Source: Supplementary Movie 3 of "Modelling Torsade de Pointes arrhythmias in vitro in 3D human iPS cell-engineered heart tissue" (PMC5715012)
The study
The authors build 3D cardiac tissue sheets from human induced pluripotent stem cells, mixing cardiomyocytes with non-myocyte mesenchymal cells. They place the sheets on a multi-electrode array and record electrical activity and contractile movement, with and without drugs such as E-4031, a blocker of the IKr potassium channel.

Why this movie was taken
It is the no-drug condition, labelled E-4031 (-) in the frames. Top: grey microscope view of a sheet; the 8 by 8 grid of black squares is the microelectrode array. The colour overlay comes from Motion Vector Prediction, which computes the magnitude of local cell motion (contraction and relaxation) by block matching; it is not a fluorescent marker. No colour key is given. Bottom: extracellular field potential (green trace), with a time axis marked 0 to 8 s. That axis belongs to the trace; no running clock is seen in the frames supplied. The exact cell ratio of this sheet and the playback speed are not stated. Scale bar 1 mm.

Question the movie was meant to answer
How is contractile motion distributed over the untreated sheet in space and time, and what does the field potential look like?

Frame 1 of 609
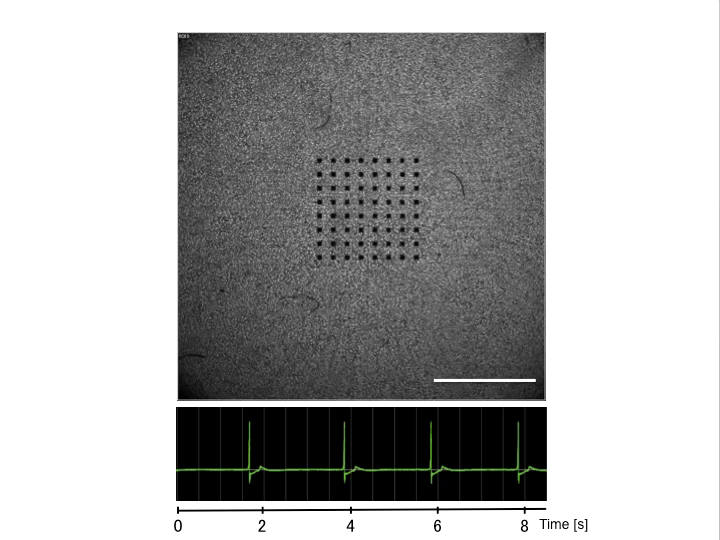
The tissue is a confluent sheet of human iPSC-derived cardiomyocytes mixed with mesenchymal cells, lying over and well beyond the 8 by 8 electrode array. In such tissue, pacemaker-like myocytes depolarise spontaneously and gap junctions pass the current from cell to cell. Sodium influx drives the upstroke, calcium entry through L-type channels triggers sarcoplasmic reticulum release and myofilament shortening, and potassium currents including IKr repolarise the membrane as calcium is cleared and the cells relax. The mesenchymal cells do not beat; they probably supply matrix and mechanical support, and can alter conduction.

With no E-4031 present, IKr is unblocked, so this is the baseline for rhythm, repolarisation and spread of motion. The already complete trace shows four similar beats about 2.0 to 2.2 s apart, near 30 per minute. Each has a sharp depolarisation spike and, about 0.3 s later, a small slow deflection that fits repolarisation, with a flat baseline between beats and no extra spikes.

The sheet itself looks mechanically quiet: no motion signal lies over its even, fine-grained texture, as expected between beats. Block matching needs an earlier frame for comparison, however, so this first image alone cannot prove rest.

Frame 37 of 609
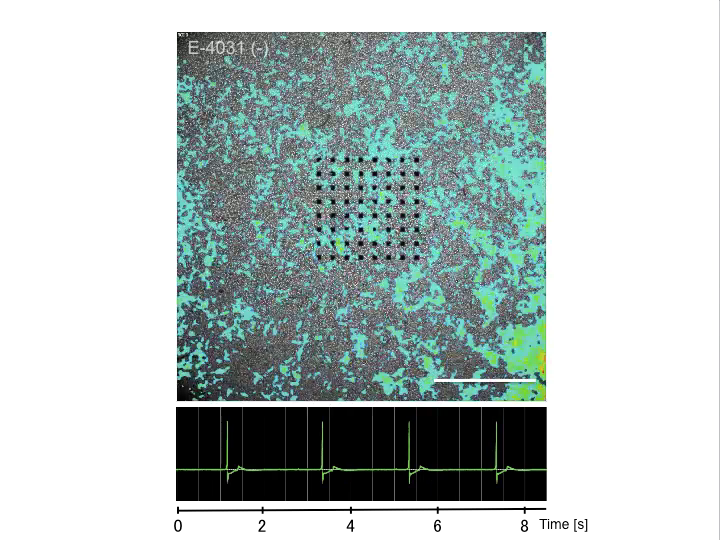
The sheet starts a beat, probably as myofilaments shorten in many coupled myocytes. Motion first appears as a band about 0.5 mm deep along one edge, next to the corner that will move most, while the rest of the sheet is still. One motion map later, patches lie over and around the electrodes and right across to the far edge. That order suggests excitation arriving from the first edge, although the maps between are not shown. The largest continuous area now lies along the strong corner's flank, with the strongest signal in the corner itself, if warmer overlay colours mean greater motion. That corner could be nearer the pacemaker site, hold more or better-aligned myocytes, or be less restrained by neighbouring tissue. Magnitude alone cannot separate contraction from relaxation, and some scattered weak patches may be block-matching noise.

The field potential keeps its rhythm: all four spikes, with their slow deflections, sit about 0.5 s earlier with unchanged spacing, so the trace is a moving window. The darker, unlabelled opening images look like a still and say nothing about mechanical rest, but the labelled images just before onset show no motion. With no time cursor, this motion cannot yet be tied to a particular spike.

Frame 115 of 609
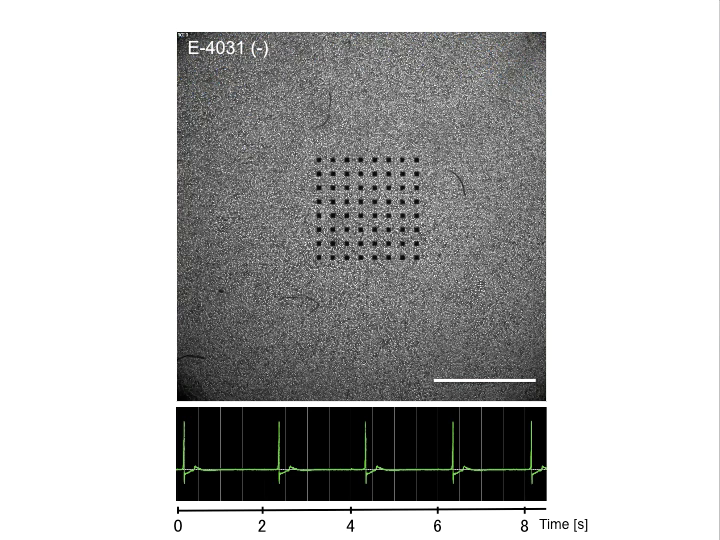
The sheet completes its beat in two successive waves and then rests. The first motion, probably shortening, clears from the starting edge and strong corner and runs out at the far edge, where it comes to fill nearly two thirds of the tissue. Before the far edge is quiet in the next beat-phase, the starting half moves again, about 14 frames after the beat began. This second motion crosses the electrode array and both flanks, then ends at the far edge, lasting longest toward its two corners.

The second wave is probably re-lengthening: each region would hold near peak shortening, then relax as its myocytes clear calcium and release their cross-bridges, in the order they were excited. Magnitude carries no sign, so this is inferred. In other human iPSC-cardiomyocyte sheets paced electrically, contraction and relaxation waves both spread from the stimulated site (PMC7511828). All motion then disappears and stays absent, as expected of diastole.

A fifth spike has entered the trace as the window advanced about 1 s, in 0.5 s steps. Successive intervals are about 2.2, 2.0, 2.0 and 1.8 s, so the pacemaker drive is slightly variable or quickening, while spike and slow deflection keep their shape. The window's coarse steps still prevent matching motion to a given spike.

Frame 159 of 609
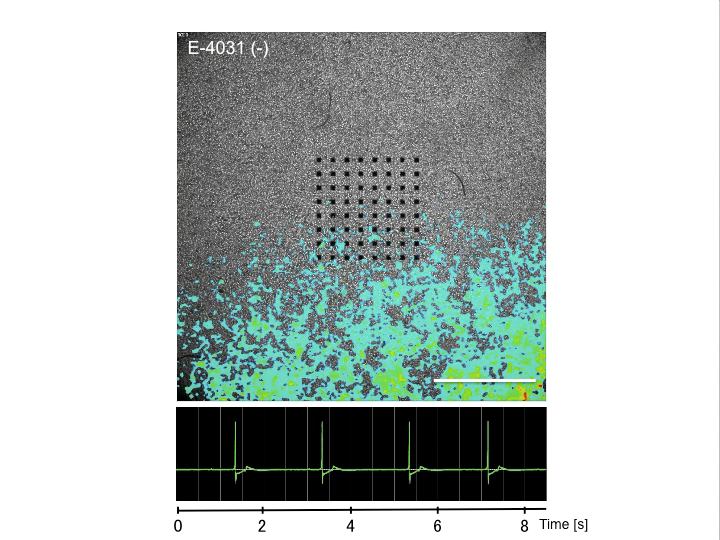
The sheet has left diastolic rest and is moving again, probably because a new action potential has released calcium and engaged the myofilaments of coupled myocytes. The onset is abrupt after a long motionless pause. The trace window has advanced about 2 s since movement was first noted, close to one beat interval, which is compatible with one mechanical cycle per electrical beat.

Motion starts, as in the previous beat, in a band roughly 0.5 mm deep along the edge next to the strong corner. It then deepens to more than 1 mm, covering much of the starting half and thinning at the nearest electrode rows, while the opposite half stays still. Recurrence of this start argues against random tracking noise. The advancing margin suggests excitation arriving from that side, though greater movement there could also cross the detection threshold first.

The four visible spikes keep their shape and spacing, with a slow deflection after each. The spike for this movement is not yet plotted: at the current rhythm it would fall just beyond the window's edge, so electromechanical delay cannot be measured.

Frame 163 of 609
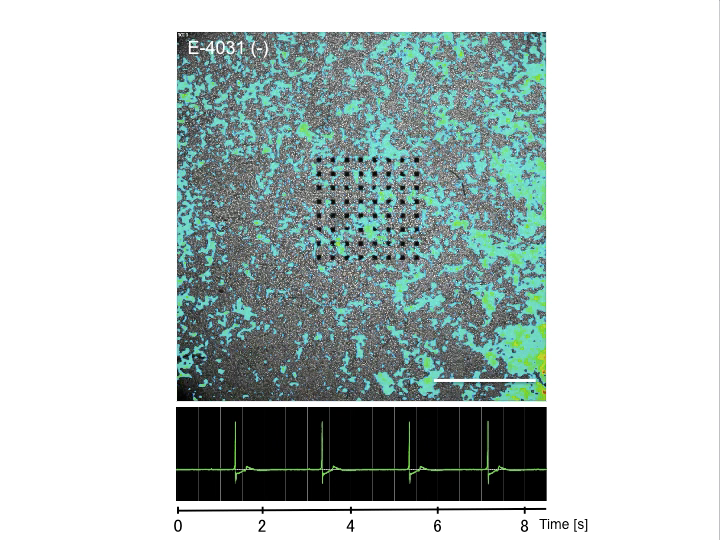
A wave of mechanical activation crosses the sheet, most likely because an action potential spreads through gap junctions and each newly excited region releases calcium and shortens. Motion advances from the previously active half through the electrode area, leading slightly on the strong corner's flank, and then reaches the opposite edge, while most of the tissue near the starting side quiets. The front keeps moving and the activity shifts with it, which weakens the idea that the starting side only crossed the detection threshold first. Its broad shape suggests a pacemaker beyond that edge, though passive pulling by contracting neighbours may add some motion.

If the overlay tracks speed, the quieting tissue need not have relaxed: myocytes near peak shortening also move little, and in the first beat the same tissue went quiet and then moved a second time. The strong corner is still moving, perhaps through larger or longer local deformation. The front covers roughly 1 mm between successive motion maps, but their uncertain timing prevents a reliable velocity. The trace has not advanced, so this beat's spike remains unseen.

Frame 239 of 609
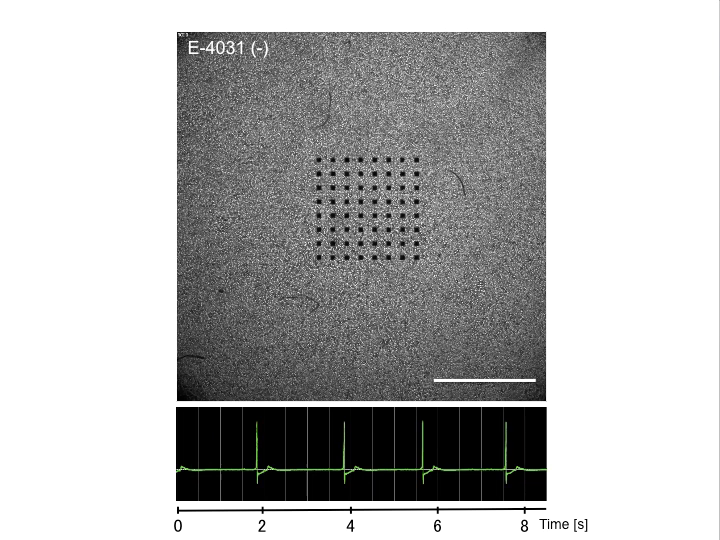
The sheet finishes this beat in the same two phases as the first and settles into diastole. The contraction wave leaves the starting half, including the strong corner, and the electrode area quiet, and runs out at the far edge. About 16 frames after onset the starting half moves again. This second wave spreads over the electrodes, leads along the strong corner's flank and finally dies at the far edge, last in the corner at the end of that flank.

The second wave most likely is relaxation, as SERCA and the sodium-calcium exchanger clear calcium, cross-bridges detach and the matrix recoils. Its recurrence makes a chance late twitch less likely, and the quiet pause in the starting half fits tissue held near peak shortening. Motion magnitude still carries no sign. The sheet then shows no motion while the trace advances about 1 s.

A new spike, probably this beat's, is plotted only after motion has stopped. Excitation must precede contraction, so the displayed trace probably lags the video, and electromechanical delay remains unmeasurable. The new spike follows its predecessor by about 1.9 s, after 1.8 s for the previous interval, so my suggestion of quickening weakens in favour of ordinary pacemaker variability. Each spike keeps its slow deflection at a similar delay, consistent with stable repolarisation with IKr unblocked.

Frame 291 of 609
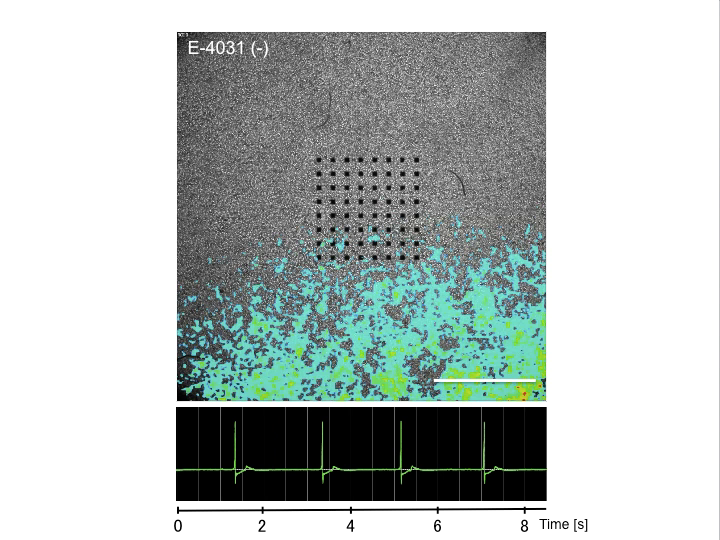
The sheet ends a long diastole and starts another beat, probably because pacemaker-like myocytes outside the view have slowly depolarised to threshold and sent a new action potential into their coupled neighbours. The tissue shows no motion for most of the interval; then the half containing the strong corner moves abruptly, while the far half stays still.

This repeats the previous onset closely: motion again thins across the nearest electrode rows, reaches slightly farther on the strong corner's flank, and peaks in that corner. Such repetition suggests a stable pacemaker side and conduction route, rather than a wandering focus. The complete rest between beats also argues against a re-entrant wave circling within the field. Spread to the far half has not yet been seen for this beat.

The trace has advanced only 0.5 s, with its spikes and slow deflections unchanged. At the recent rhythm, this beat's spike would again fall just beyond the window, consistent with one contraction per depolarisation.

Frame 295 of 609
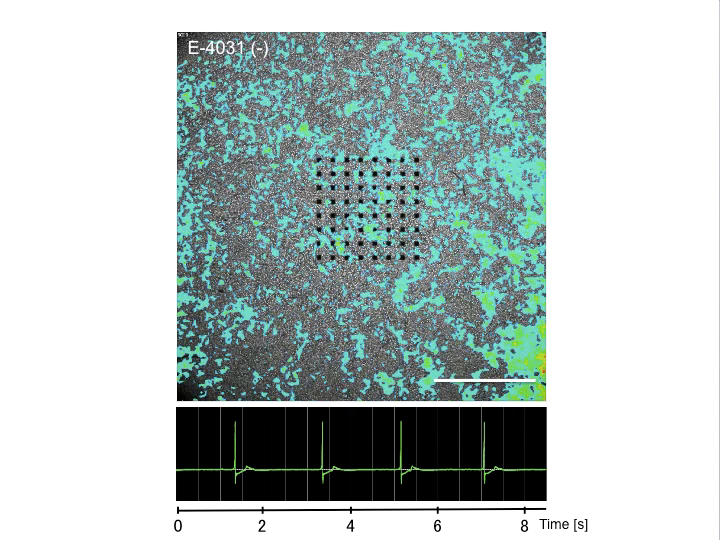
The sheet carries this beat's first wave right across to the far edge, most likely because gap-junction current excites each region in turn and calcium release then starts local shortening. Motion first passes the electrode array, again leading on the strong corner's flank, while the starting half still moves; it then reaches the opposite edge as most of the starting side falls quiet. The front again covers about 1 mm between motion maps, so direction and, within this coarse sampling, speed match the previous beat. That strengthens the case for one fixed pacemaker side and continuous coupling, with no visible block, although coarse motion maps cannot exclude local conduction differences.

Motion in the far half is still patchy, probably because the wave is only arriving there: in the earlier beats the far edge later moved over more than half its area, about as fully as the starting edge had. Weaker shortening is therefore not needed to explain it, although some of that movement could be passive. The quieting starting side is probably near peak shortening, as in both earlier beats it paused and then moved again. The trace has not advanced, so it adds nothing about this beat.

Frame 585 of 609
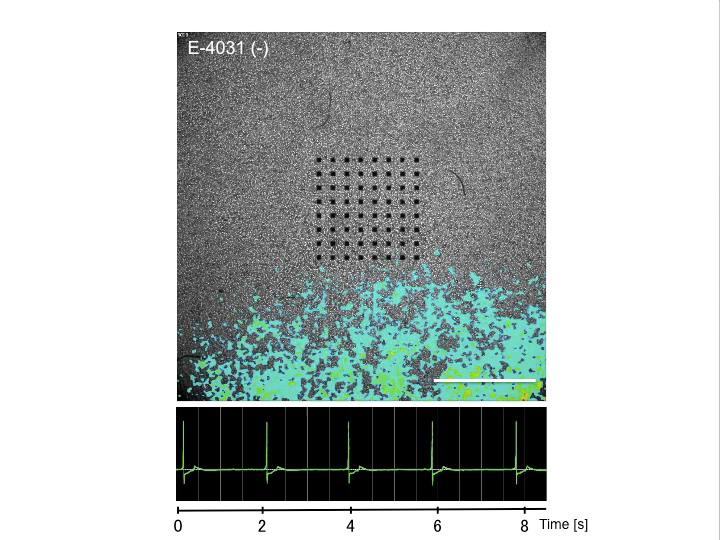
The sheet finishes one beat, runs through a whole further beat and starts another. The contraction wave ran out at the far edge; about 16 frames after onset the starting half moved again and a second wave, probably relaxation, took the same route and ended at the far edge. After full rest, the next beat repeated both waves in the same order, with the second beginning about 18 frames after the first. The sheet rested again, and now motion fills much of the strong corner's side, is strongest near the corner and fades at the nearest electrode row, while the far half is still. Five similar onsets since the start make a stable pacemaker side likely.

The trace has advanced about 5 s and gained three spikes. The four visible intervals are each about 1.9 s, so pacemaker drive has steadied near 31 per minute. Unchanged slow deflections and no extra spikes fit stable repolarisation with IKr unblocked.

The last two mechanical onsets are about 160 frames apart, against 122 to 134 before, though the spikes have not slowed. The next spike would now lie over 1 s beyond the window. The two panels therefore probably do not run in step. Five contractions and five newly plotted spikes agree in number, but the shifting offset cannot prove one-to-one coupling.

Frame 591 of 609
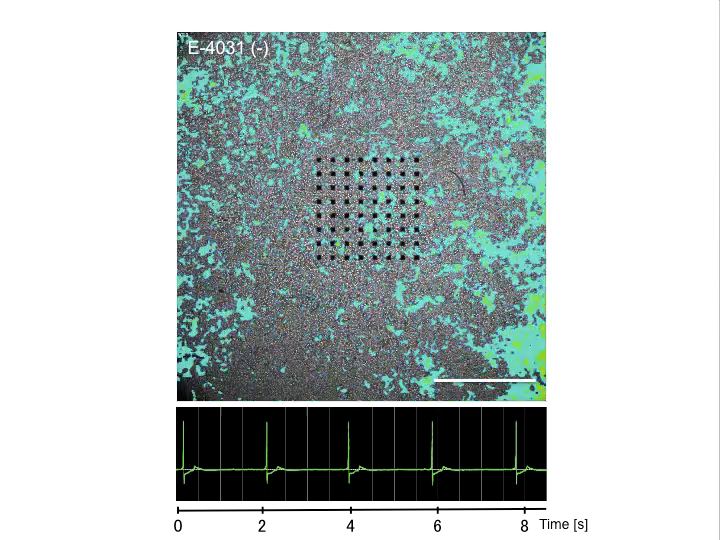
The sheet propagates this fifth beat to the far edge, most likely as gap-junction current recruits each region in turn and local calcium release drives shortening. Motion passes through the electrode array, reaching farther on the strong corner's flank than on the opposite one, and then enters the far half, again about 1 mm per motion map. The route has now repeated in five beats, supporting a stable pacemaker side.

Quieting follows the same direction: the middle of the starting side goes nearly still, then motion thins over the array while the far edge and both flanks keep moving. An ordered trailing edge suggests that each region has its own brief shortening phase and then nears peak tension; passive pulling alone would explain this less well. The flanks and strong corner may keep moving because of uneven strain or restraint.

The repeated route does not show uniform conduction, since coarse motion maps cannot exclude local differences. In spontaneously beating monolayers elsewhere, the order of contraction did not always match the order of electrical excitation (PMC7511828). The unchanged trace cannot time this beat.

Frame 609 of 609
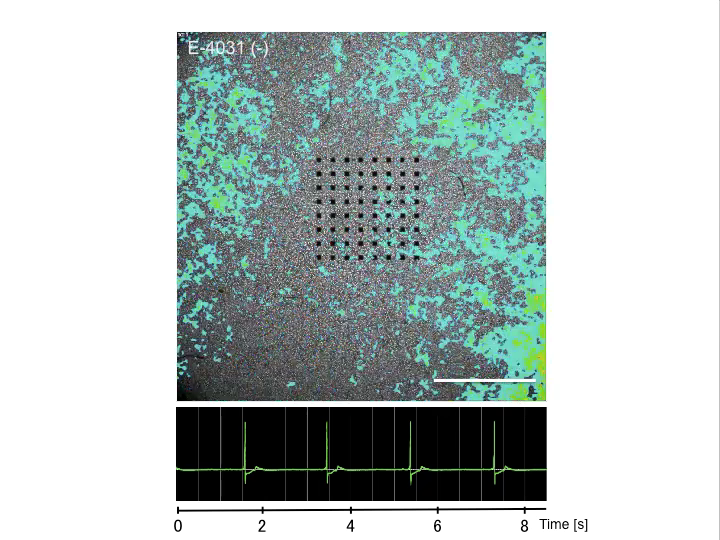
The sheet probably passes from contraction into relaxation, and each phase travels through it in the same direction. The contraction wave runs out at the far edge, where motion peaks while the starting half, including the strong corner, goes still. Without the whole sheet returning to rest, the starting half then moves again, and this second motion spreads across the array and up both flanks, again leading on the strong corner's side, while the middle of the starting side quiets.

The second wave begins about 16 frames after this beat's onset, as in the four earlier beats (14 to 18), whereas beats start at least 122 frames apart. It is therefore probably re-lengthening as repolarisation and calcium removal follow the activation order, though magnitude carries no sign. The trace advances 0.5 s and keeps 1.9 s intervals without an extra spike. Because every beat shows this pair of waves and the trace shows no paired spikes, an early second beat is unlikely.

The pause in each region supports tissue held near peak shortening before it relaxes. The movie ends before rest returns.

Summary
The sheet behaves as a coupled cardiac tissue. Pacemaker-like myocytes probably fire spontaneously, gap junctions pass excitation from cell to cell, and calcium release makes each region shorten. Mesenchymal cells do not beat and probably supply matrix and support. The sheet rests without detectable motion between beats (frames 115 and 239). Five beats begin on the strong corner's side (frames 35, 157, 289, 423 and 585), cross the electrode array and reach the opposite edge. In every beat the starting half then falls still, and 14 to 18 frames after onset a second wave takes the same route, probably as the cells relax (from frames 49, 173, 305, 441 and 601). The fifth is cut off at frame 609.

The field potential shows regular spikes. Intervals shorten from 2.0–2.2 s at the start to about 1.9 s at the end, near 31 beats per minute, with one 1.8 s interval. A slow deflection follows each spike by about 0.3 s, consistent with repolarisation. Real elapsed time for the motion is unknown, so it is given in frames.

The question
The movie answers this partly. Its spatial answer is clear: two waves of motion per beat sweep the whole 3.6 mm view from one side, lead on the strong corner's flank and are uneven in size (frames 35–61, 157–187, 289–319, 423–453, 585–609), with full rest between beats (frames 115, 239). The field potential is also clear: sharp spikes, one slow deflection each, nearly regular intervals and no extra beats (frames 1, 159, 239, 585, 609).

Three things stay open. The overlay has no key or sign, so contraction and relaxation are inferred. The trace moves in 0.5 s steps at a shifting offset: mechanical onsets are 122 to about 160 frames apart while spikes stay near 1.9 s, so electromechanical delay and strict one-to-one coupling are not shown, although five contractions and five new spikes agree in number. Drug effects need the E-4031 movie.

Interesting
First, all five beats enter from the same side. A stable pacemaker region beyond the view could explain this. I am confident of the direction, less of the cause: in spontaneously beating monolayers, contraction order need not follow electrical order (PMC7511828). Activation maps from all 64 electrodes, wider calcium or voltage imaging, and pacing from the opposite side would test it.

Second, the later motion wave repeats the route of the first after a local pause. Relaxation may follow activation order, with regions held near peak shortening between; paced monolayers show both waves spreading from the stimulated site (PMC7511828). If one beat is about 1.9 s, the delay is roughly 0.2–0.3 s. Confidence is good that the pair is regular, as it appears in five beats, and moderate that it is relaxation. Signed displacement vectors, synchronised calcium imaging and E-4031 would test it; prolonged repolarisation should delay the second wave.

Third, the strong corner, and next the far corner on the same flank, move most, and the tissue around the array least. In the paper's E-4031 movie of what appears to be the same sheet, the same corner is again strongest although motion follows a different, rotating path, which favours a local tissue property over nearness to the pacemaker. Myocyte density, alignment, mesenchymal content or restraint could differ. Staining for troponin, vimentin and connexin-43 after motion mapping, then freeing the edges, would separate these.

